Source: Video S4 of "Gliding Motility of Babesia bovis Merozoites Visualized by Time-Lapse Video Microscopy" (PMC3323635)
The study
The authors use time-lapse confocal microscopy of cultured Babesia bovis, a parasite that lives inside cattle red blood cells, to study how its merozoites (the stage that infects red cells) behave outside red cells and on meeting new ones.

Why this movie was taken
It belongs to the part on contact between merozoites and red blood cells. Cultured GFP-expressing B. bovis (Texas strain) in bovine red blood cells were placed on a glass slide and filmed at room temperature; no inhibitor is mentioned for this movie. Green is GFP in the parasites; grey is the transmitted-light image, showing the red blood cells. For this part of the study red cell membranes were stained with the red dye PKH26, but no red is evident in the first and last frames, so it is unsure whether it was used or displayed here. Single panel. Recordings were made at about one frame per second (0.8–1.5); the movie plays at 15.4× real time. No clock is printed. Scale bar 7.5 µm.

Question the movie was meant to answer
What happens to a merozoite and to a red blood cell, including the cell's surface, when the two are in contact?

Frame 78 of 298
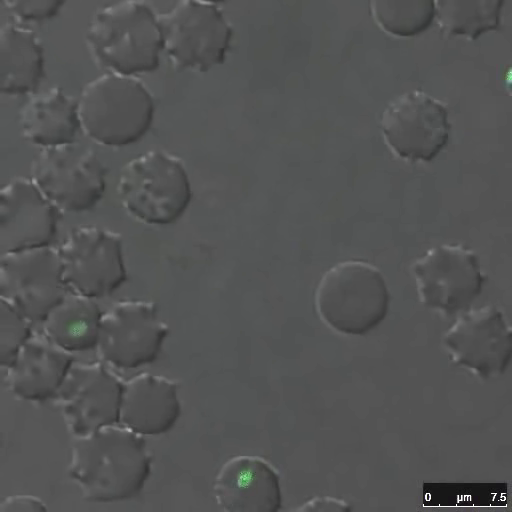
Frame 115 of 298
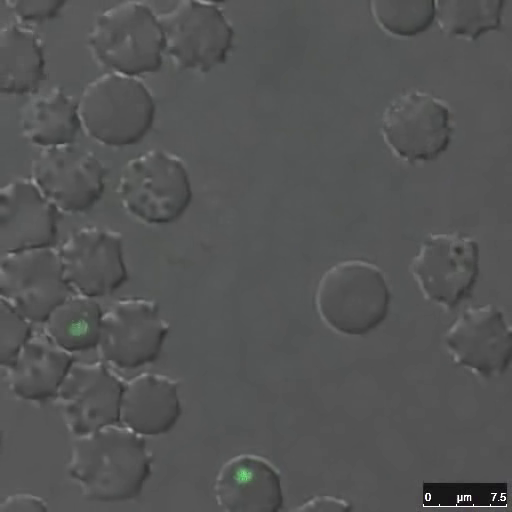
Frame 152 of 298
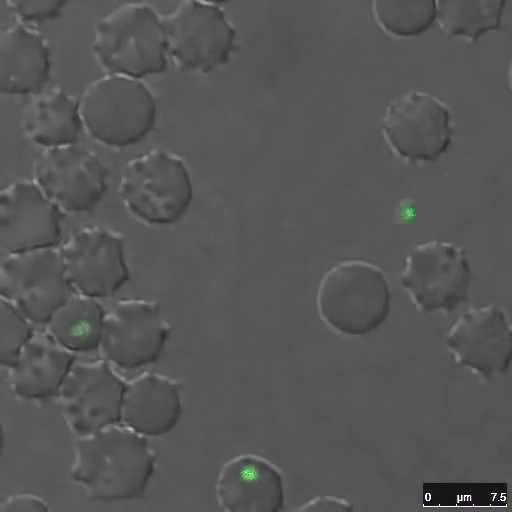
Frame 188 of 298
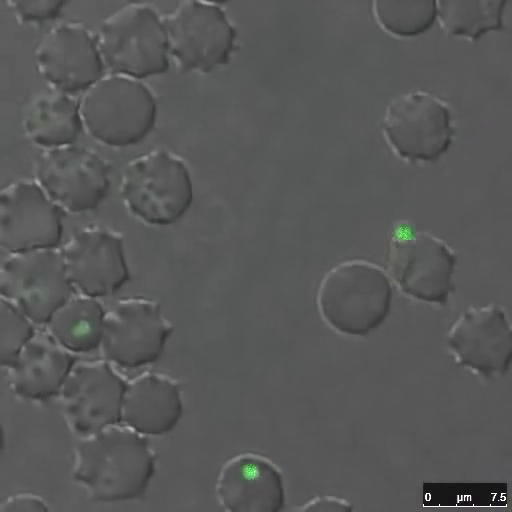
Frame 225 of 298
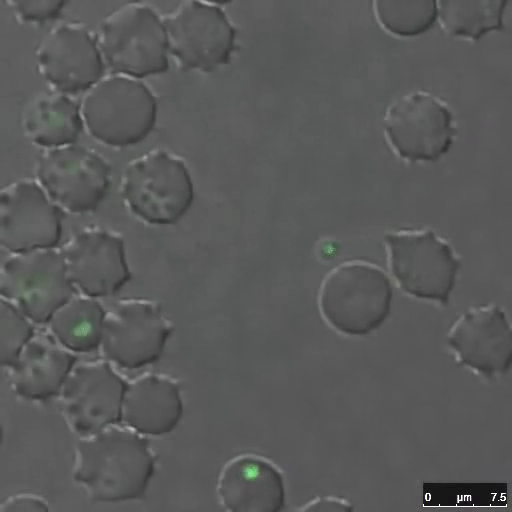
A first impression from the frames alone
Echinocyte loses spikes from the contact site outward and stays rounded. Spikes beside the merozoite vanish within a frame or two and flank bumps flatten over the following minutes, while other spiky cells keep theirs. Cells touched only in passing regain bumps. P. falciparum invasion is known to often make hosts spiky, so the opposite here is worth testing. Local added membrane or inward-bending lipid, raised tension, or swelling could each do this. The local start favours a signal spreading from the entry site, but part of the cell lies outside the field and entry is not resolved.

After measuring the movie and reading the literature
Bumpy red cells smooth as parasites enter
In the only two clear cases filmed, a bumpy cow red blood cell became smooth within seconds of a Babesia parasite entering it and stayed mostly smooth to the end of the movie, about one minute in one case and four in the other.

What is not tested comes first. These movies contain no volume, area or tension measurement and no blocked-entry control, so the cause is inferred. The boldest claim kept is a count: bumps were lost within seconds in 2 of 2 clear entries into bumpy or angular cells.

In Video S4 the first merozoite reaches a crenated cell at frame 51. Crest spikes vanish in one to a few frames and the arc stays smooth to frame 298, about 4 min. Rim texture steps down by 74% and 49% in the two crest arcs; the left flank falls over tens of seconds, and two arcs show no lasting fall. Compression blocks lag near the parasite, so fine order is unsafe, but flank blocks were being refreshed. In Video S3 an angular cell is touched at about frame 53; its far side smooths by 55 (0.65 to 0.27 px) and reaches 0.14 px, while two bumpy neighbours do not change. It had already declined slightly long before contact. S2 is ambiguous, S5 untestable, and S1 shows no such entry in the frames viewed.

Controls limit the story. Untouched S4 cells show smaller steps, at most 37%, but that one is a real local smoothing, and untouched S5 cells lose bumps slowly with a focus change. Of four crossings without entry, one clearly smoothed both upper arcs; one side recovered within seconds, the other took over a minute. The right-hand cell stayed angular with fewer bumps after its second crossing. Lasting change is therefore not unique to entry.

The explanation I favour, at about 55%, is withdrawal of spare membrane into the vacuole, raising tension. The S3 dye ring forming as the far rim smooths, and the lack of radius increase, support it. The lag on the S4 left flank speaks against a purely cell-wide pull and keeps a local lipid or signal possible. Swelling is unmeasured.

The source paper reports furrowing where a merozoite attaches and membrane pulling on departure, but not bump loss or lasting rounding; Fig 4 shows the S3 host before and after without comment. The nearest work, in P. falciparum, finds stepwise area loss and sphering followed by spike formation. B. divergens-infected cells are called tensed and spherical. What remains new is the erasure of existing bumps at entry, in two B. bovis events. Imaging crenated cells in 3D with volume dye, against motor-blocked attachment, would decide.

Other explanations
1. Parasite lipid or signal acting from the entry site (first reader's preference), about 17%. For: in the S4 host near spikes go first, the left flank later. Against: S3 far side smooths within 2-3 frames; partial recovery after crossing. Local secretion that reverses is not excluded.
2. Swelling, about 13%. For: lasting rounding. Against: no rise in S3 outline radius. Untested without volume; a flattened cell could round up at fixed outline.
3. Pushing, turning or lifting of the cell by the parasite, including change of focal level, about 10%. For: crossed cells are visibly dragged and reshaped. Against: both entered cells stay smooth after the parasite is still.
4. Spontaneous bump loss coinciding with contact, about 4%. For: real untouched loss in S4 and S5, and the slow pre-contact decline in S3. Against: step at contact twice, and -74% against at most -37% in untouched S4 arcs.
5. Codec or display artefact, about 1%: limits fine timing only.

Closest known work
PMC8206130 (opened by passages), nearest: P. falciparum, 3D; host area falls stepwise by the vacuole area and the cell becomes more spherical, then becomes an echinocyte. It attributes echinocytosis to membrane remodelling by rhoptry release or vacuole formation, and sees it even when entry is blocked. Same: area withdrawal and sphering. Left as new: existing bumps disappear at entry, in B. bovis and bovine cells, 2 events.
PMC6148197 (opened by passages): B. divergens, human cells; strong deformation during entry, and infected cells have a 'tensed spherical shape' lost around egress. Same: tense round infected cell. Left as new: its onset at entry on a bumpy cell.
Not opened, abstracts only: PMC4184798 and PMC10721198 (wrapping and tension), PMC10113305 (echinocytosis inhibits invasion).
Searches found no direct match, within open titles and abstracts only.

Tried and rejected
Rejected claims: 'no untouched cell loses bumps' (40 show some do); 'contact gives brief, entry gives lasting smoothing' as a rule (1 of 4 crossings clearly smoothed the upper arcs, one side recovered slowly, and the right-hand cell kept a lasting change); an outward wave (block lag, and S3 counter-example).
Rejected measurements: a check gave no output, rerun as; a check contours switch between inner and outer rim and catch GFP, so only the host trend is quoted, with its noise; a check had misplaced control centres; a check fit of S3 cell (42,151) failed and (465,290) was unstable; a check arc values of the right-hand echinocyte are invalid because the cell moves away from the fixed centre, so it is judged by eye; a check fit of the S3 partial-entry cell is unstable (radius 21-40).

